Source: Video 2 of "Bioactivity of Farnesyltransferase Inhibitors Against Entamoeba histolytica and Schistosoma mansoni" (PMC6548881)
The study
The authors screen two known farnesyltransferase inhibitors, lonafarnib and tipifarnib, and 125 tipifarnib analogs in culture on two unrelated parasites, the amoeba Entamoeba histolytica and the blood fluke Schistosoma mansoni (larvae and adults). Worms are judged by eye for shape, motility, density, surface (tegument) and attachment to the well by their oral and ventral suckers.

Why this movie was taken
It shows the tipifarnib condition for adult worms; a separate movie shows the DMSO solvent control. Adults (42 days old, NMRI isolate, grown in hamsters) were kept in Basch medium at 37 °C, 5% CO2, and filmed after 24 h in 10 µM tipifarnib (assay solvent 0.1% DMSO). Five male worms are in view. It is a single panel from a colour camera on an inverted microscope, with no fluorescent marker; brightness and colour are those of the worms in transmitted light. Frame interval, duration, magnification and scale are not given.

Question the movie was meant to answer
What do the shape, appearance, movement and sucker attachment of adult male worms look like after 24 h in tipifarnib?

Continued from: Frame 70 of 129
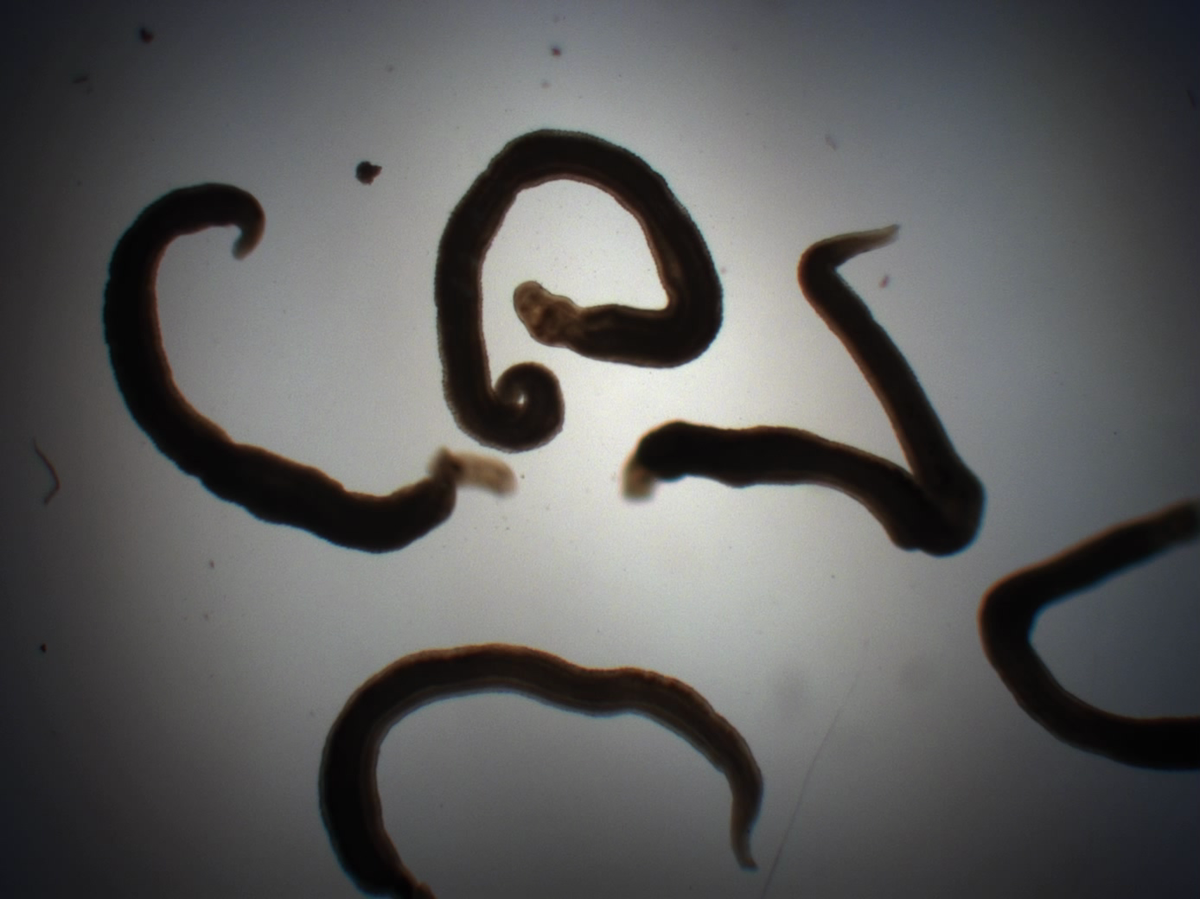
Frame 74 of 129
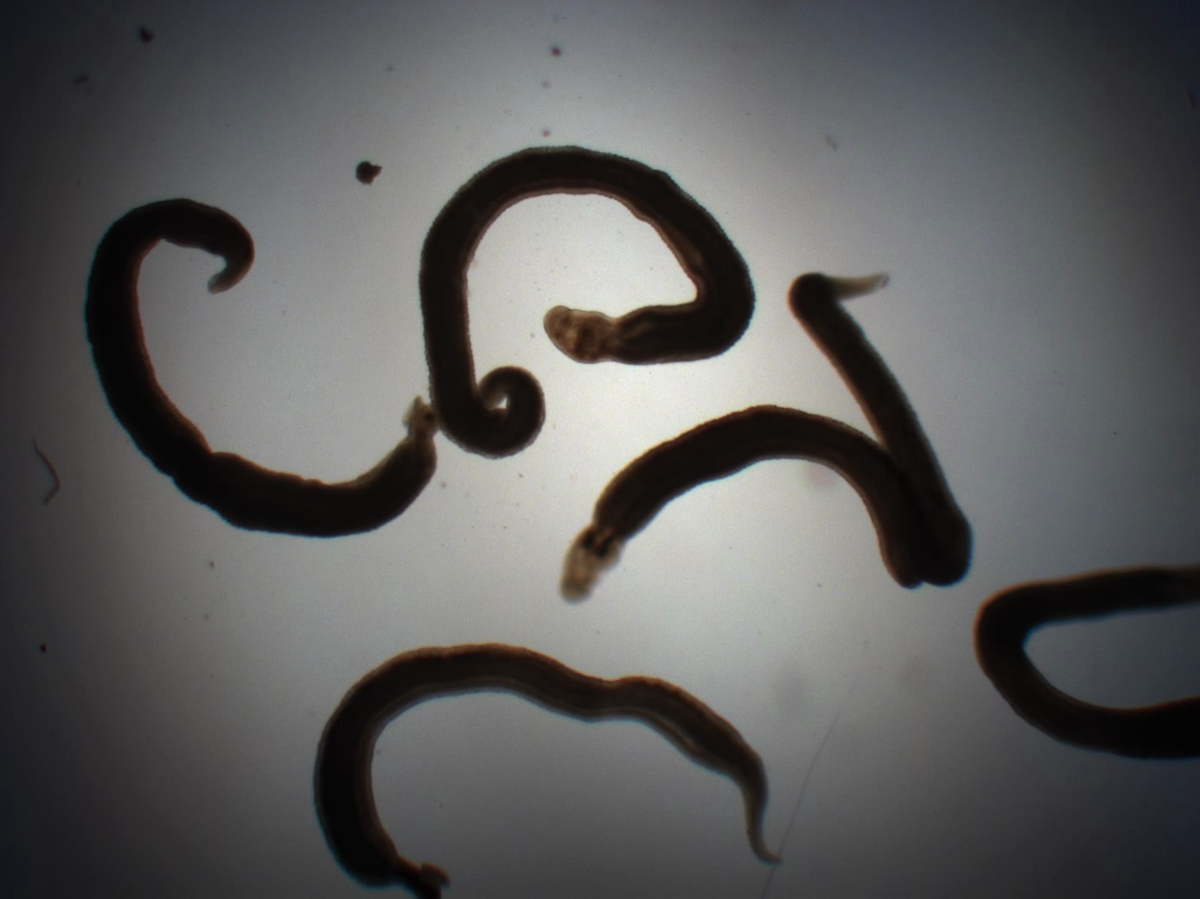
The V-shaped worm shows that its forebody muscle can still extend and aim the head: in one quick move the front trunk arches and the tucked pale forebody swings out toward the lowest worm, then stays nearly fixed. Two dark spots now show at the forebody's base, probably the paired gut branches holding digested blood pigment, so the forebody has kept its internal layout. Holding still afterward could be sucker grip or just a pause.

The leftmost worm raises its forebody to the coiled worm's tail bend, where it looks shorter, either contracted or slipped beneath its neighbour. The coiled worm then widens its loop, and its head first tilts, then slides back with the bend, further weakening the case for grip there.

The lowest worm flicks its tail out, curls it in and extends it again as its front end reappears; the rightmost tightens its U. Local bending persists in all five, without clear crawling.

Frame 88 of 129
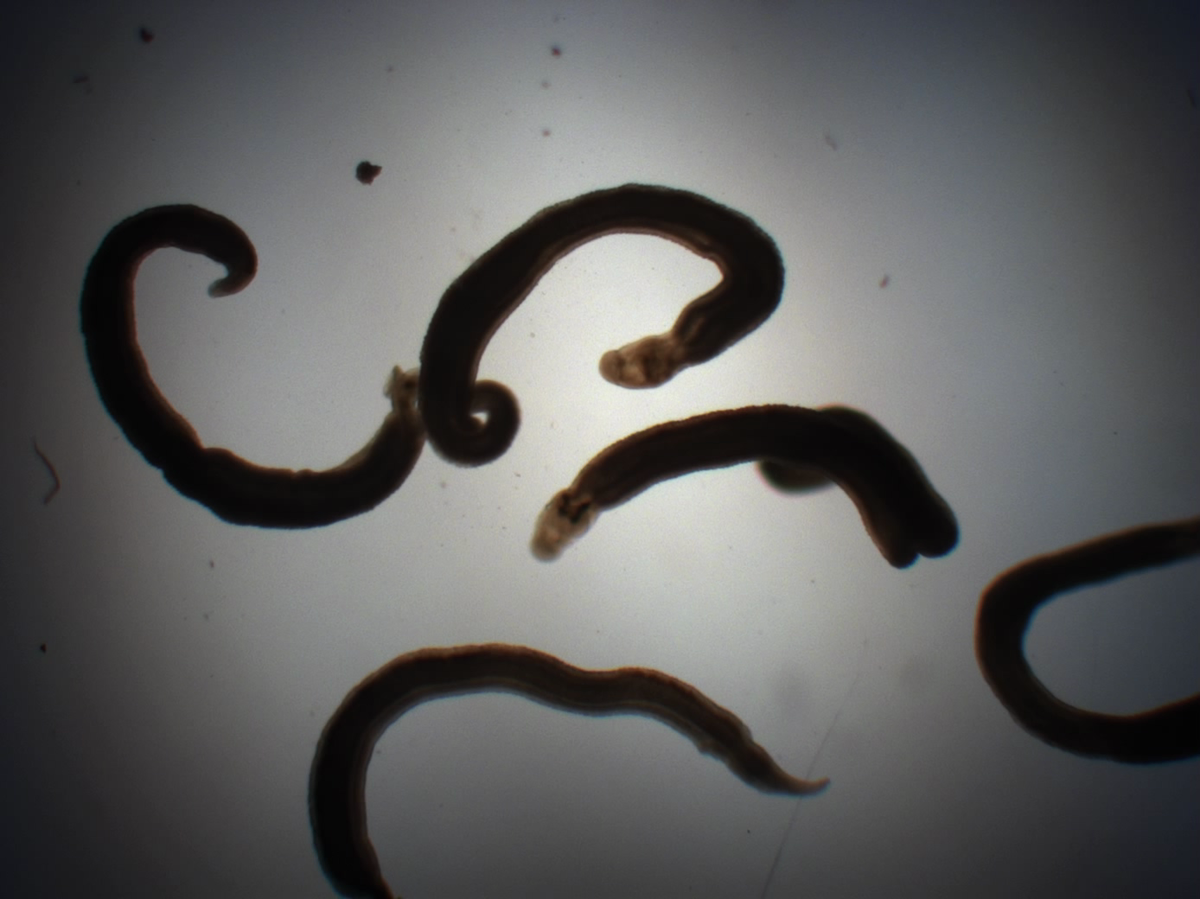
The V-shaped worm now works its two ends separately, so its nerves and muscles still control body regions independently. Its rear half, straight at first, curls and swings across its own front trunk until the tail tip emerges on the far side, then pulls back and curls behind the trunk again. Longitudinal muscle probably shortens along one flank, relaxes and shortens again. Meanwhile its forebody retracts and tilts, then re-extends to a new position. Its earlier stillness therefore was not lasting sucker grip. A dark forked mark returns at the forebody base, supporting the gut-branch reading.

The coiled worm rests for most of the interval, then abruptly opens and tilts its loop. Its head travels with the bend while the tail spiral persists, again arguing against firm anchorage. The leftmost worm's head shifts at the same moment, probably pushed by that contact.

The lowest worm's tail contracts and extends repeatedly, and the rightmost opens, tightens and reopens its U. Motility persists without visible crawling.

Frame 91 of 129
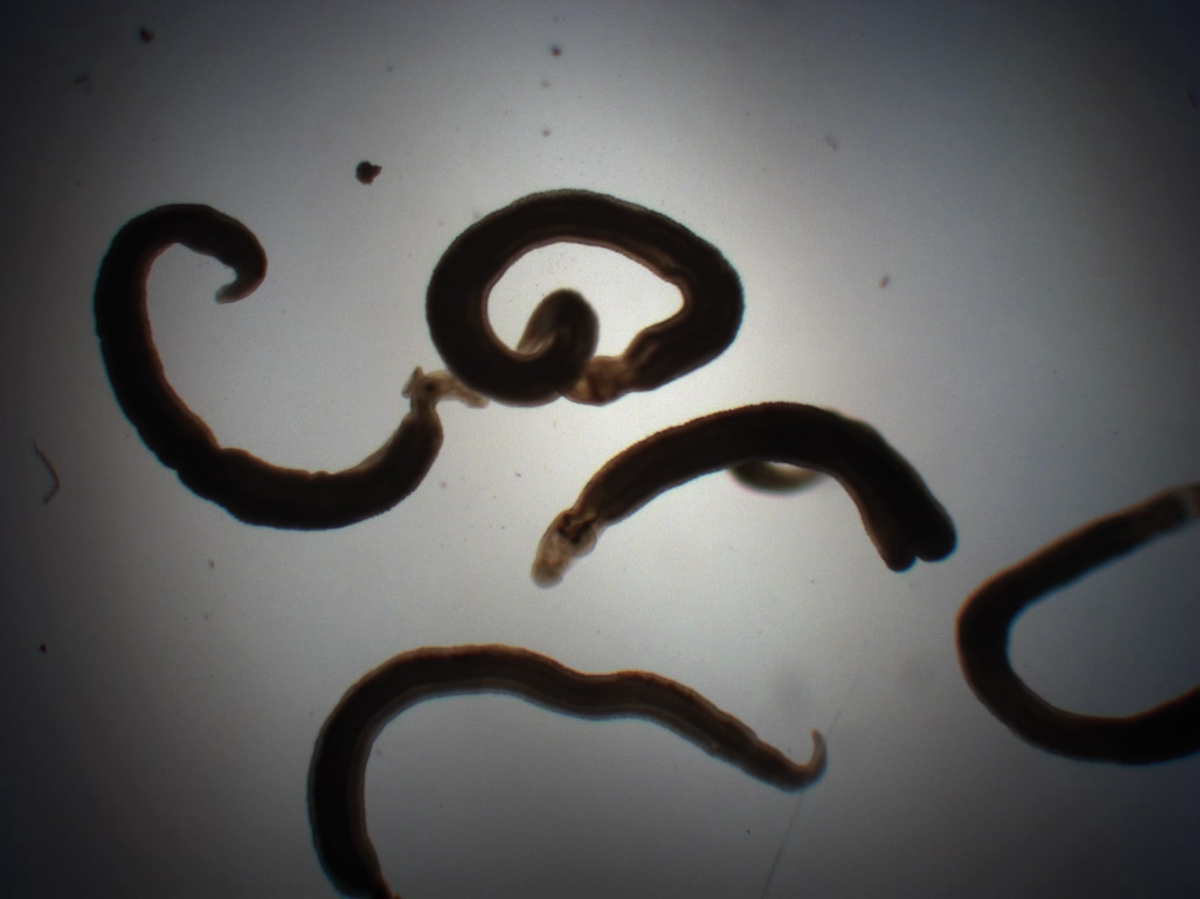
The coiled worm is closing its loop by bending its rear trunk while partly unwinding the tail spiral, so neighbouring body levels are doing opposite things. Longitudinal muscle along the inner flank of the rear trunk probably shortens as the tail's inner muscle relaxes. The bend builds steadily, carrying the loosened tail hook to the head and then across its tip. The head slides a little with the loop, again without sign of a fixed sucker.

As that bend moves off, the leftmost worm's slender forebody reappears ahead of its protruding ventral sucker. Its earlier short look was therefore probably its neighbour's cover rather than contraction.

The V-shaped worm slowly lengthens its forebody, probably by circular muscle squeeze, and its forked gut mark stays in place. The lowest worm quickly hooks its tail tip and holds it while its trunk rests. The rightmost worm shifts its U toward the others, bringing its paler front end to the edge of view.

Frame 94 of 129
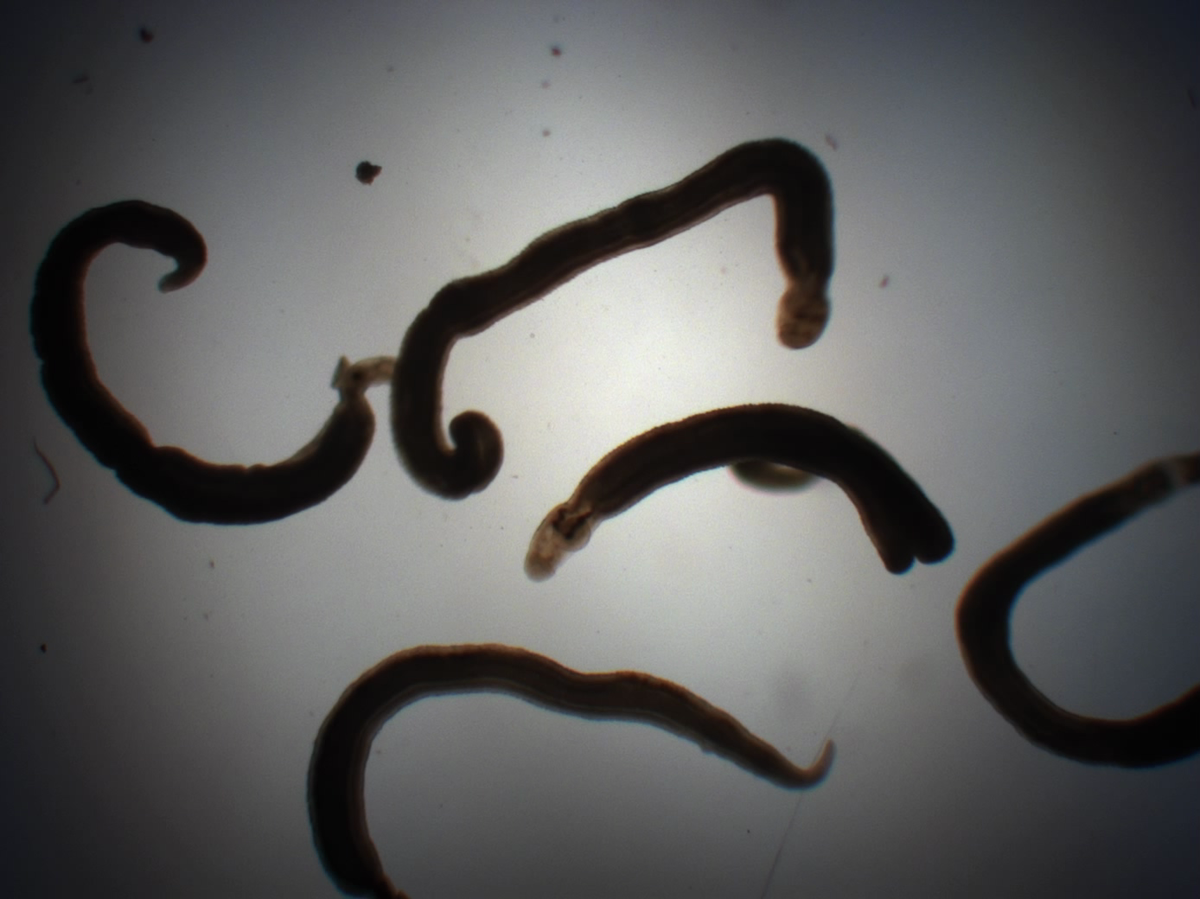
The coiled worm releases its loop in one abrupt move after first winding it tighter. Its trunk thickens and the ring narrows, with the head sliding under the rear trunk until its pale tip shows inside the loop. The mid-trunk then springs nearly straight and slimmer, while a sharp bend remains behind the head and the tail stays curled. Longitudinal muscle on the loop's inner flank probably relaxed as the opposite flank shortened, perhaps with circular squeeze and elastic recoil. Both ends kept their own bends, so control remains regional.

The released head swings about five body widths from its old place, strong evidence that neither of its suckers was anchored. The leftmost worm shifts outward by more than a body width at the same step with its C almost unchanged, probably pushed by its neighbour's trunk. Its suckers didn't hold it against that shove either. In the DMSO movie, one male's ventral sucker holds nearly the same spot while its trunk thrashes around it, so weak grip is a real difference between these two films.

The lowest worm only loosens its tail hook; the other two barely change.

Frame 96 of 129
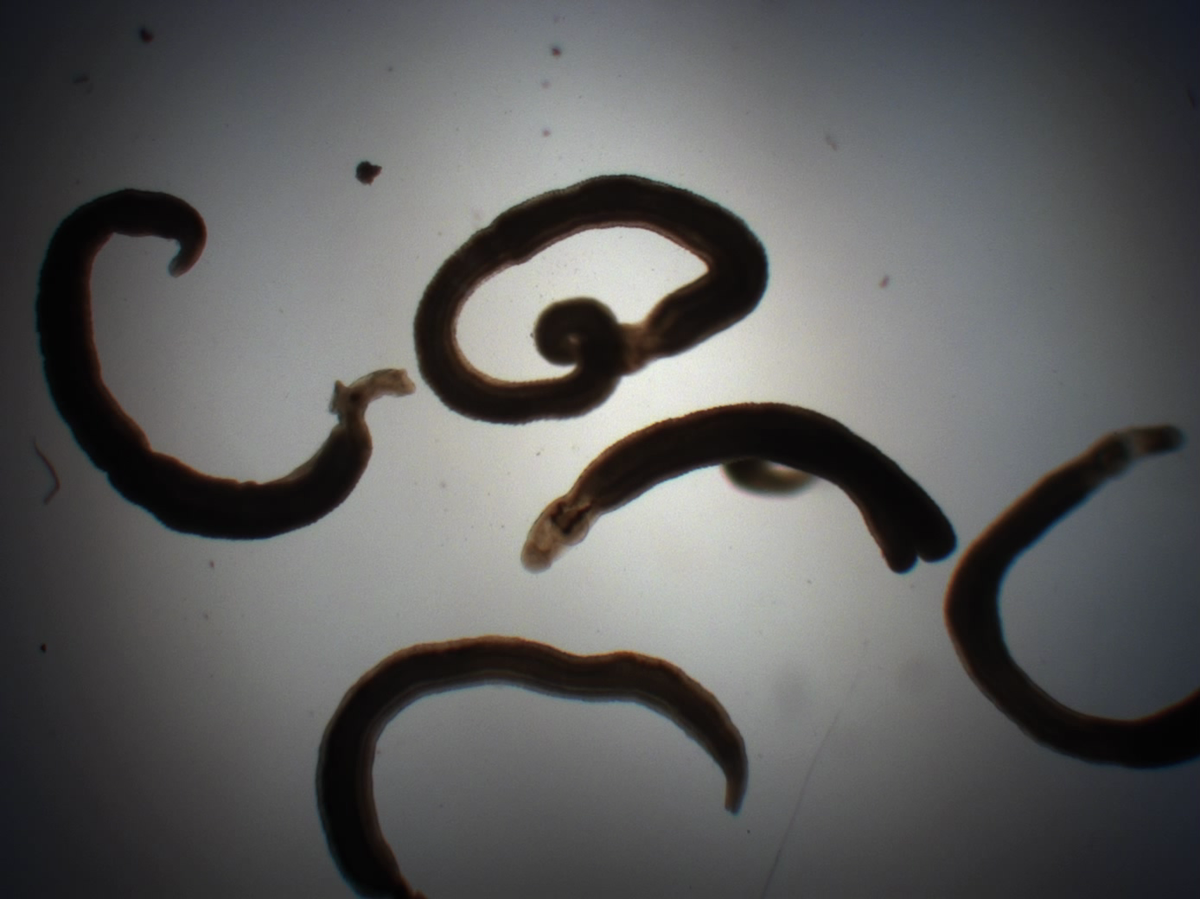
The coiled worm undoes its sudden opening by bending its whole trunk again, so the straightening was not exhaustion or lasting loss of tone. The trunk first arches into a broad C as the head swings inward, then thickens and closes until the tail spiral lies across the pale forebody. Longitudinal muscle along the inner flank probably shortens along most of the trunk, while the tail keeps its own coil. The head travels freely throughout, so neither sucker took hold after the earlier release.

As that trunk withdraws, the leftmost worm's slender forebody and jutting ventral sucker come back into view. Its head stays near its old place, through possible grip or simple rest.

The lowest worm unhooks its tail tip and then bends the tail the opposite way, so its two flanks can still alternate. The rightmost worm brings its narrow front end into view; the V-shaped worm hardly moves. Outlines remain free of gross blistering.

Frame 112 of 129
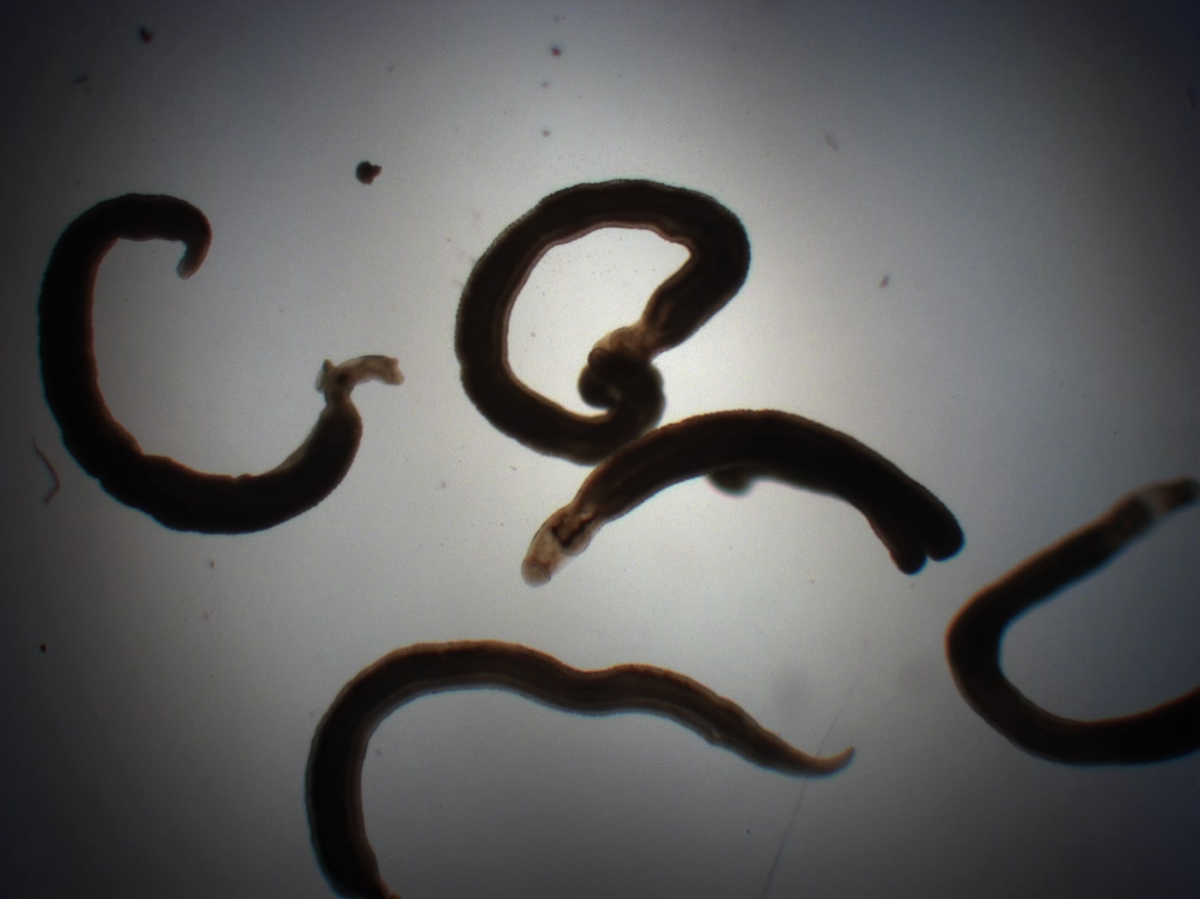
The coiled worm runs a full bending cycle: its rear trunk opens and carries the tail away from the head, then bends inward again until the tail passes through the loop and over the front trunk, and finally widens. The tail spiral turns edge-on midway, so the rear body twists or lifts off the floor, probably because longitudinal muscle contracts unevenly around its circumference. The uncovered forebody is still short and blunt, and its head shifts with the loop, without clear anchorage.

The V-shaped worm's blurred rear end swings back and forth beneath its trunk, appearing on either side. Its forebody and gut mark stay nearly fixed, even when the coiled worm's tail touches it. This fits sucker grip, but friction could also hold the head.

The lowest worm's tail beats repeatedly, ending slender and extended, probably by circular squeeze. The rightmost tightens and reopens its U, while the leftmost rests. Local motility persists without visible crawling.

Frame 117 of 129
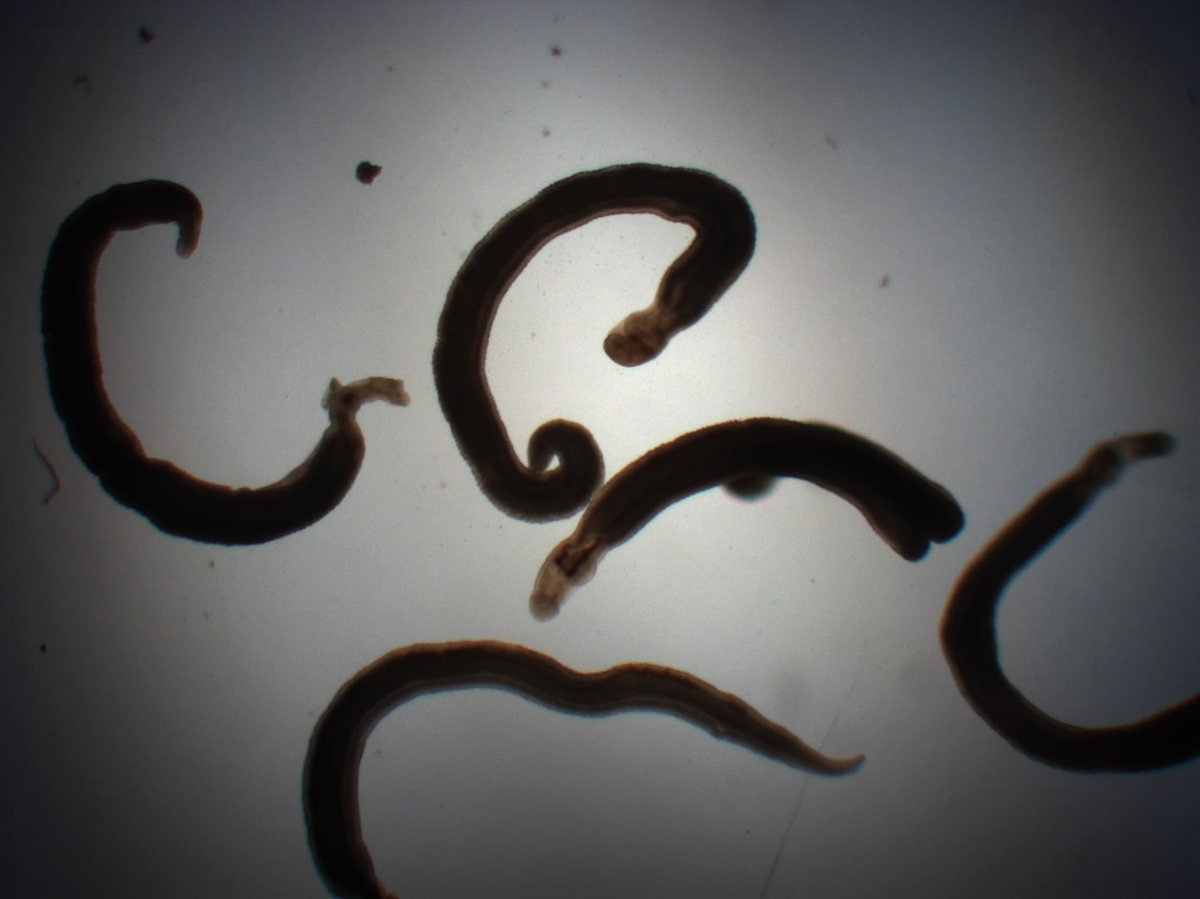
The coiled worm relaxes its rear-trunk bend while holding the tail spiral, again controlling neighbouring regions separately. Longitudinal muscle on the loop's inner flank probably lengthens, perhaps with pull from the opposite flank. The opening is quickest at first and then slows, carrying the spiral off the head and toward the base of the V-shaped worm's forebody. The uncovered forebody is still short and rounded, so its muscle probably stays contracted; its head shifts only slightly, which rest could explain as well as grip.

The V-shaped worm's head and gut mark move together, away from the arriving tail, probably pushed by it. This weakens the earlier suggestion that its suckers were holding.

The rightmost worm swings its front arm inward and brings its narrow, pale forebody fully into view, so its head is also free to move. The leftmost worm shifts only a little, and the lowest stays extended after its earlier beating, so activity remains intermittent and uneven.

